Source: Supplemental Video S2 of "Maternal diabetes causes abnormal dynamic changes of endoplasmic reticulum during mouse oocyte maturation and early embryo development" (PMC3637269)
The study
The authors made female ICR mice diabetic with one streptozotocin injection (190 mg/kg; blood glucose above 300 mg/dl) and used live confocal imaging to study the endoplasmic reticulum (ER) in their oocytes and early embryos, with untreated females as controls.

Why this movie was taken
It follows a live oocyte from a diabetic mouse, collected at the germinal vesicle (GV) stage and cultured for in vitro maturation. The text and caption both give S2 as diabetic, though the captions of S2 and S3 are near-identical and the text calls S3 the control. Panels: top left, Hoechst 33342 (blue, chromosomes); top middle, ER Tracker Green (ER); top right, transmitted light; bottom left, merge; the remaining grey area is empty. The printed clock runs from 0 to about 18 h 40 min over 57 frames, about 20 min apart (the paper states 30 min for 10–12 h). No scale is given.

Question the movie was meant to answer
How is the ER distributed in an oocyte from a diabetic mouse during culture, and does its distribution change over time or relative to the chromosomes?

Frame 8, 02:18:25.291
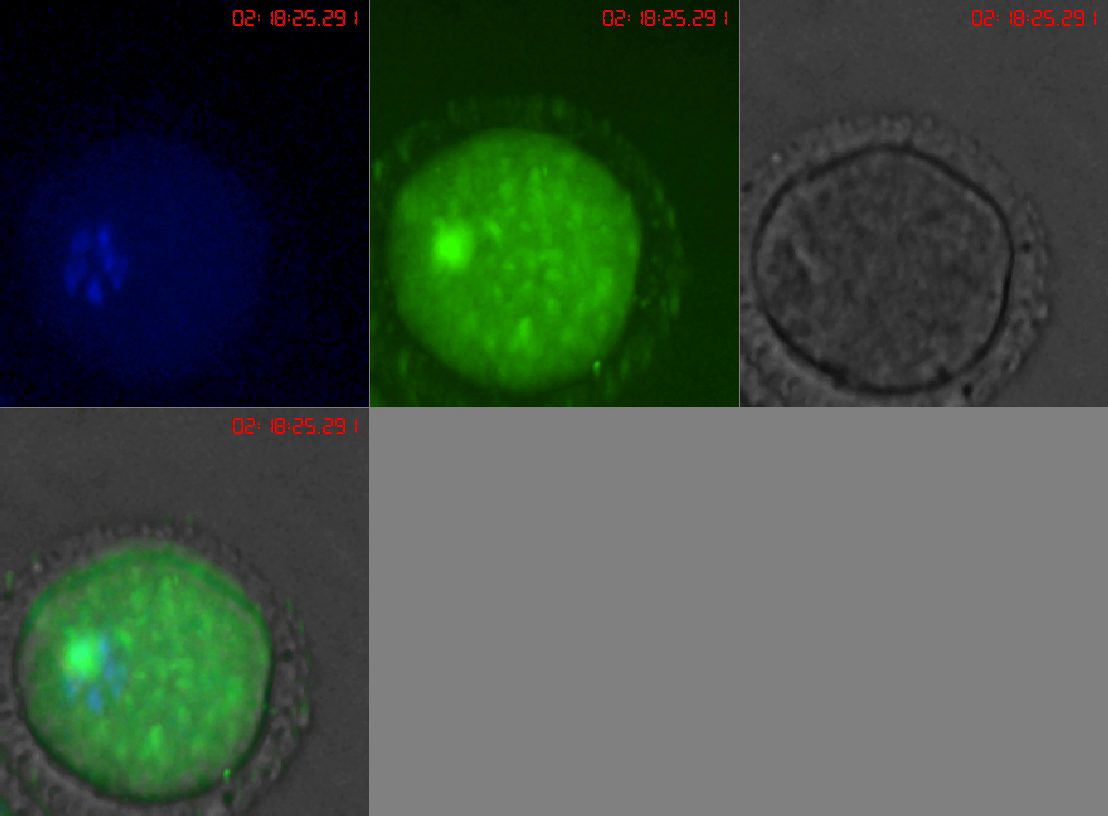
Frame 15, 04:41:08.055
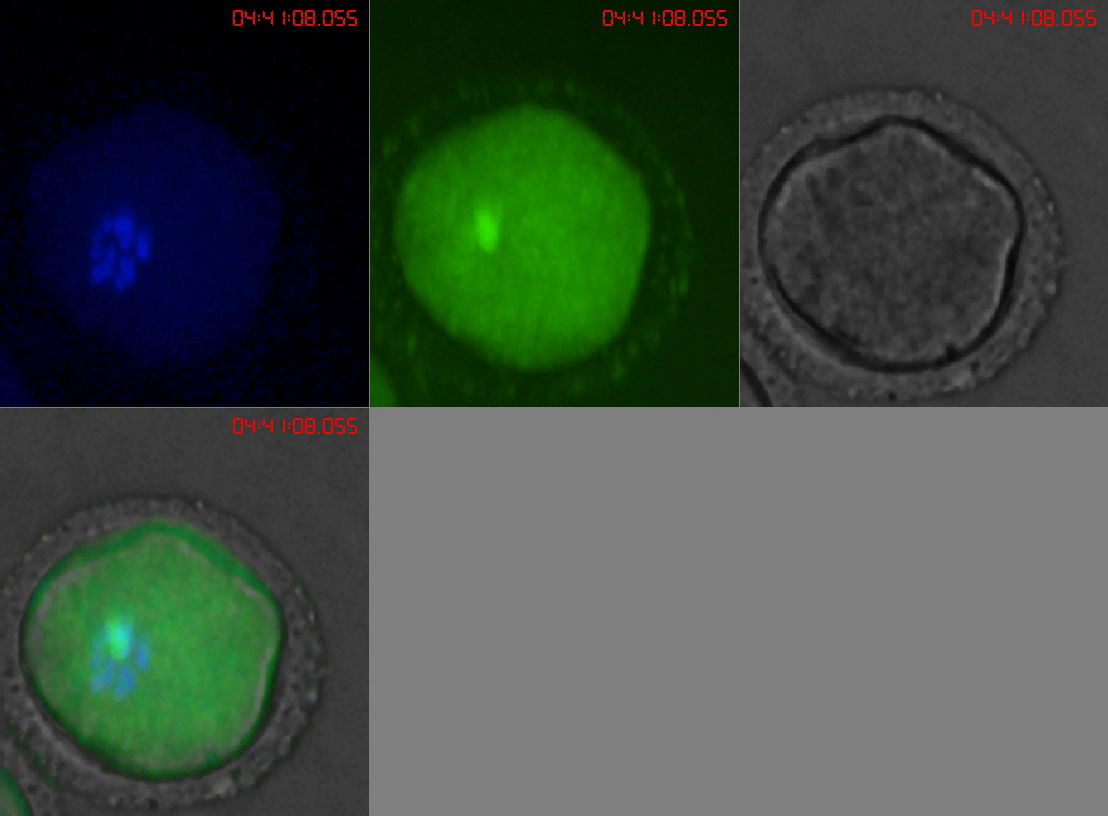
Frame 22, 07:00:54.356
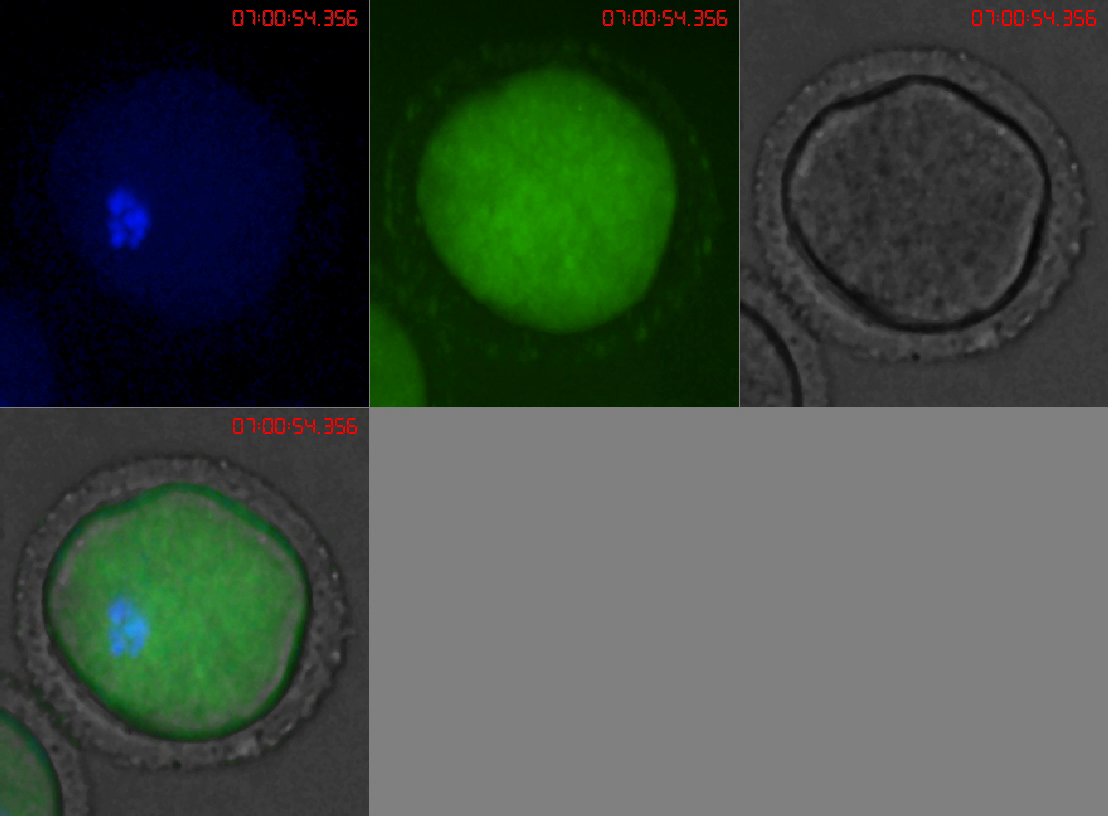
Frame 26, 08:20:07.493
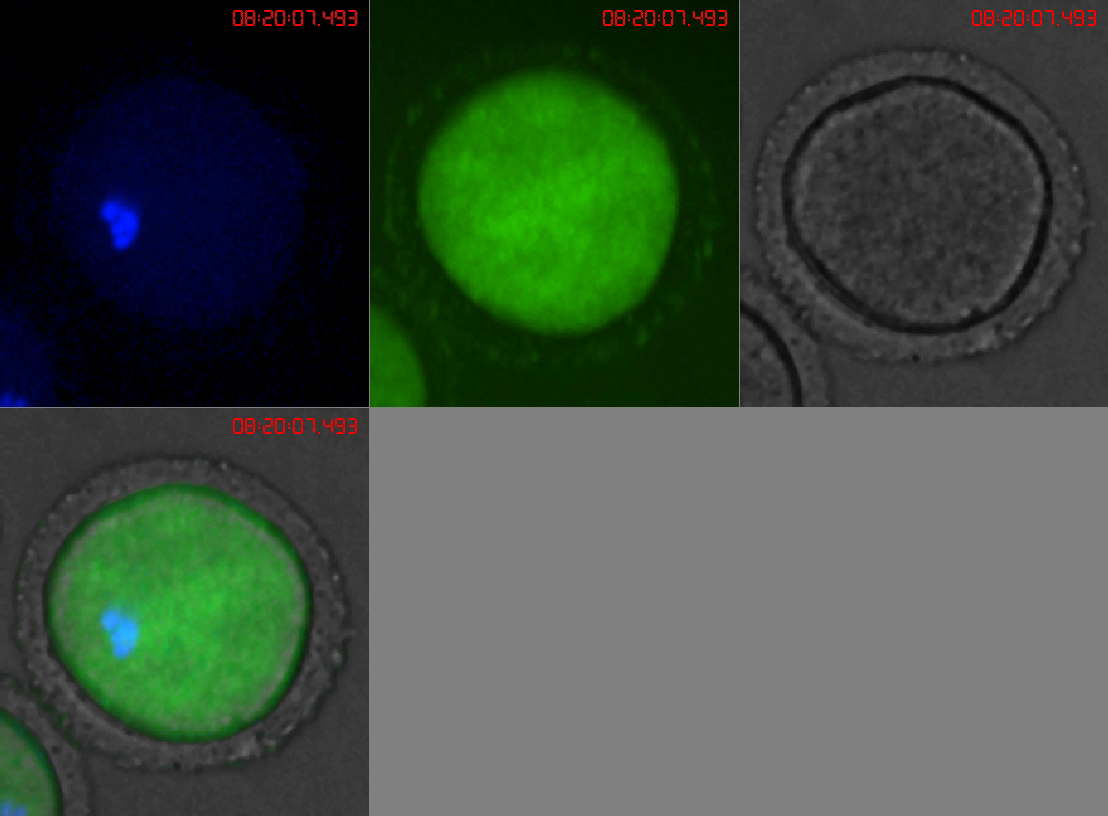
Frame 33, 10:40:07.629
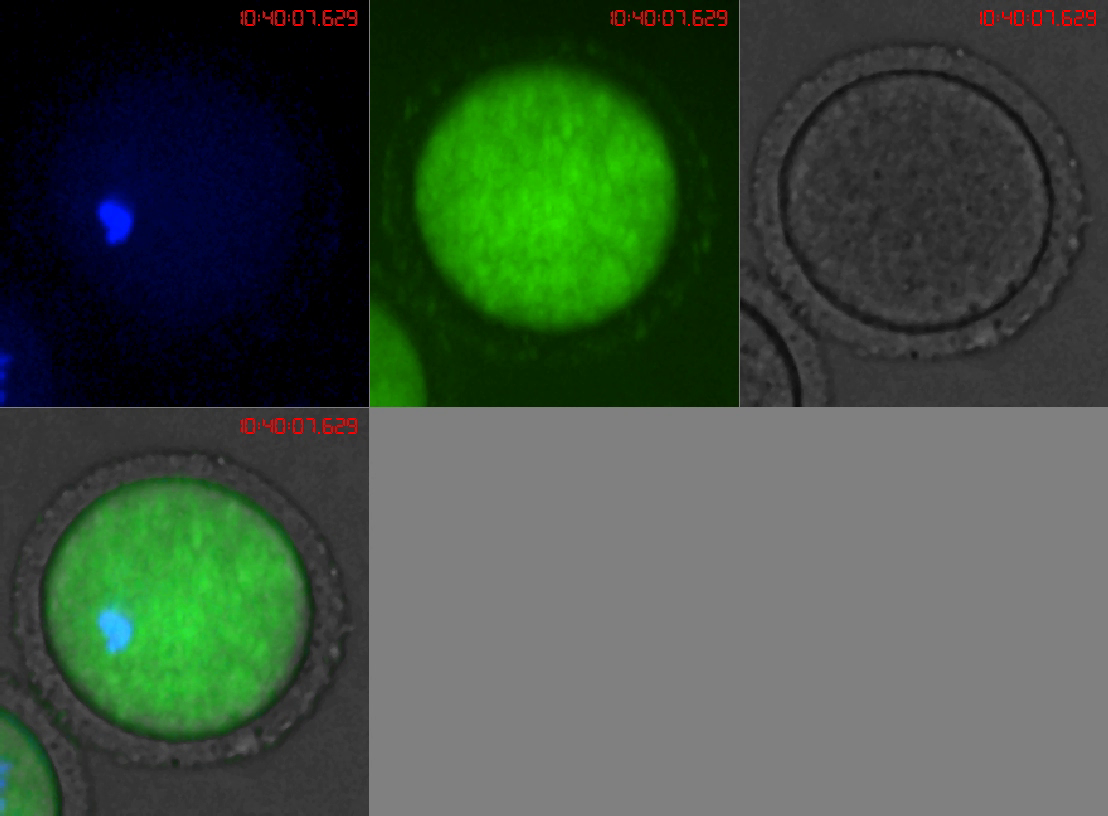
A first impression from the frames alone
The bivalents leave the ER body, the body fades, and the bivalents pack without an ER-bordered spindle zone. Seen: the ER body narrows between about 4 h and 4 h 41 min, lies at the rosette's edge by 5 h 20 min, and is faint at 5 h 40 min and absent by 6 h 20 min. The bivalents then condense into one compact mass by about 8 h, with no ER-poor, ER-bordered spindle outline. The notes report such a zone in the S3 oocyte on the same clock. Inference: loss of ER-chromosome association may precede or accompany failed bipolar spindle assembly, with chromosomes clumping rather than congressing. Turning of a spindle pole out of the section is a serious alternative. One oocyte cannot link this to diabetes.

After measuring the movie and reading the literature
Egg chromosomes clump without a membrane-cleared spindle zone
In one mouse egg reported as diabetic, a bright clump of internal membrane beside the chromosomes fades away, and the chromosomes then pack into one mass without the membrane-poor space seen around the chromosomes of a second egg that divides.

What cannot be tested comes first. There is no tubulin and no z-stack, and only one oocyte per condition passed nuclear breakdown in the movies opened. Spindle failure, its cause and any role of diabetes are therefore inferences.

In a normal mouse oocyte the first meiotic spindle lies in an ER-poor pocket ringed by ER. S3, the control by text and Figure 2A, shows this in 9 of 9 measured frames (f14-f22): green near the chromosomes falls to 0.56-0.72 of same-depth cytoplasm, and anaphase and a polar body follow.

S2 does not. A bright ER body, overlapped by the bivalent ring at about 2-5 h, shrinks steadily from 3:00 to 5:40 and is gone by 6:00-6:20 while total ER signal is stable. It parts from the chromosome centroid only in the last three frames in which it is measured. The bivalents pack to under half their area by 8 h, with integrated Hoechst roughly conserved, though blue saturates from f21. No ER-poor zone is found in 19 of 19 frames, f16-f34. The observation is confirmed.

The null result has limits. Synthetic voids of x0.75 were found in 6 of 6 frames and x0.85 in 5 of 6, but smaller ones were not tried, and the early nuclear hole is clear in only 3 of 6 frames. A normal-sized, ER-poor spindle hidden by orientation is unlikely, because the chromosomes remain imaged. A small spindle, or one filled by ER, remains open.

The interpretation holds in part. No migration, anaphase or polar body follows, so a failed or reduced spindle is somewhat more likely than not (0.55). Packing alone is ordinary: S3 packs on a similar clock. Loss of the body first does not make it the cause. The oocyte is irregular from 2:18 and appears to lyse at 11:22-11:40, so a generally failing cell would explain everything. ER forced into the worm meiotic spindle does not block meiosis.

The source covers this partly. It reports homogeneous ER and shows this oocyte in Figure 2C, but not the 4-8 h sequence. By eye, panels up to "8h" come from roughly the first 3 h, and the "9h" transmitted panel from after apparent lysis. ER was nevertheless already homogeneous from 6:20, before it.

Homogeneous MI ER is known after podophyllotoxin and aflatoxin, and spindle defects are known in diabetic oocytes. What remains new is a time order in one oocyte. Z-stacks with labelled tubulin in many oocytes would decide.

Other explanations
(a) A spindle or oblique plate is present but ER is not excluded from it: 0.3. For: normal timing of packing, elongated mass. Against: no migration or anaphase.
(b) Spindle pole turned out of section: 0.08. Against: the chromosomes stay imaged, and a spindle cut through its chromosomes should leave a hole from any angle. Not excluded: a green-blue focal offset, or a hole smaller or shallower than those tested.
(c) ER detection, focus or display artefact: 0.07. Against: mean green stable over f8-f20; larger voids are detectable. For: early nuclear hole clear in only 3 of 6 frames.
(d) For the body alone, it moved out of plane instead of dispersing: about 0.3, not separable without z-stacks, and compatible with any of the above.
(e) Root cause photodamage, dye or culture stress, not diabetes: cannot be ruled out. The outline is irregular from 2:18 and the cell appears to lyse at about 11:30. S3 divided on the same clock, but equal dose and medium are not stated.

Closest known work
Nearest: PMC3637269 (source, opened): same oocyte, homogeneous ER and lack of a ring reported. Left as new: the time order of body loss, then packing, and a measured absence of an ER-poor zone, in one oocyte.
PMC8170041 (passages opened): podophyllotoxin makes mouse MI ER homogeneous; fixed time, no aggregate loss.
PMC9135037 (passages opened): aflatoxin gives the same ER pattern; no time-lapse of it.
PMC7791178 (passages opened): spindle/chromosome defects 38.0% in diabetic against 13.2% in control oocytes; no ER.
PMC4814827 (passages opened): Rab6a knockdown gives ER clusters and spindle defects; no such sequence.
PMC11095938 (passages opened): FMNL2 loss gives ER clumps; normal ER surrounds the spindle.
PMC6959240 (abstract and start opened): ER-derived vesicles in a layer outside the MI spindle.
PMC12495482 (opened): ER forced into the C. elegans meiotic spindle widens it, meiosis mostly proceeds; speaks against ER invasion as a sufficient cause.
PMC9066052 (passages opened): ER ensheathes misaligned chromosomes in mitosis and delays it.
PMC8720995 (abstract only): spindle defects in diabetic oocytes.
FitzHarris 2007, the primary work on ER and cytoskeleton in mouse oocytes, is cited in papers I opened but was not read.

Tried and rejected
- Bleaching or gain as cause of body loss: mean green stable.
- Chromosomes leaving the section: integrated Hoechst roughly conserved, limited by saturation from f21.
- Packing as the anomaly: dropped, S3 packs on a similar clock.
- Insensitive void test: partly answered. Deep synthetic voids found in 6 of 6 frames, shallow in 5 of 6, early nuclear hole clear in 3 of 6.
- Stage focus jump at f36: S3 at the same clock shows none (correlation 0.82).
- S3 f8-f13 void values: not used, since neighbours entered the mask and the null was unreliable.
- Not possible: tubulin, z-stack, more oocytes past GVBD.

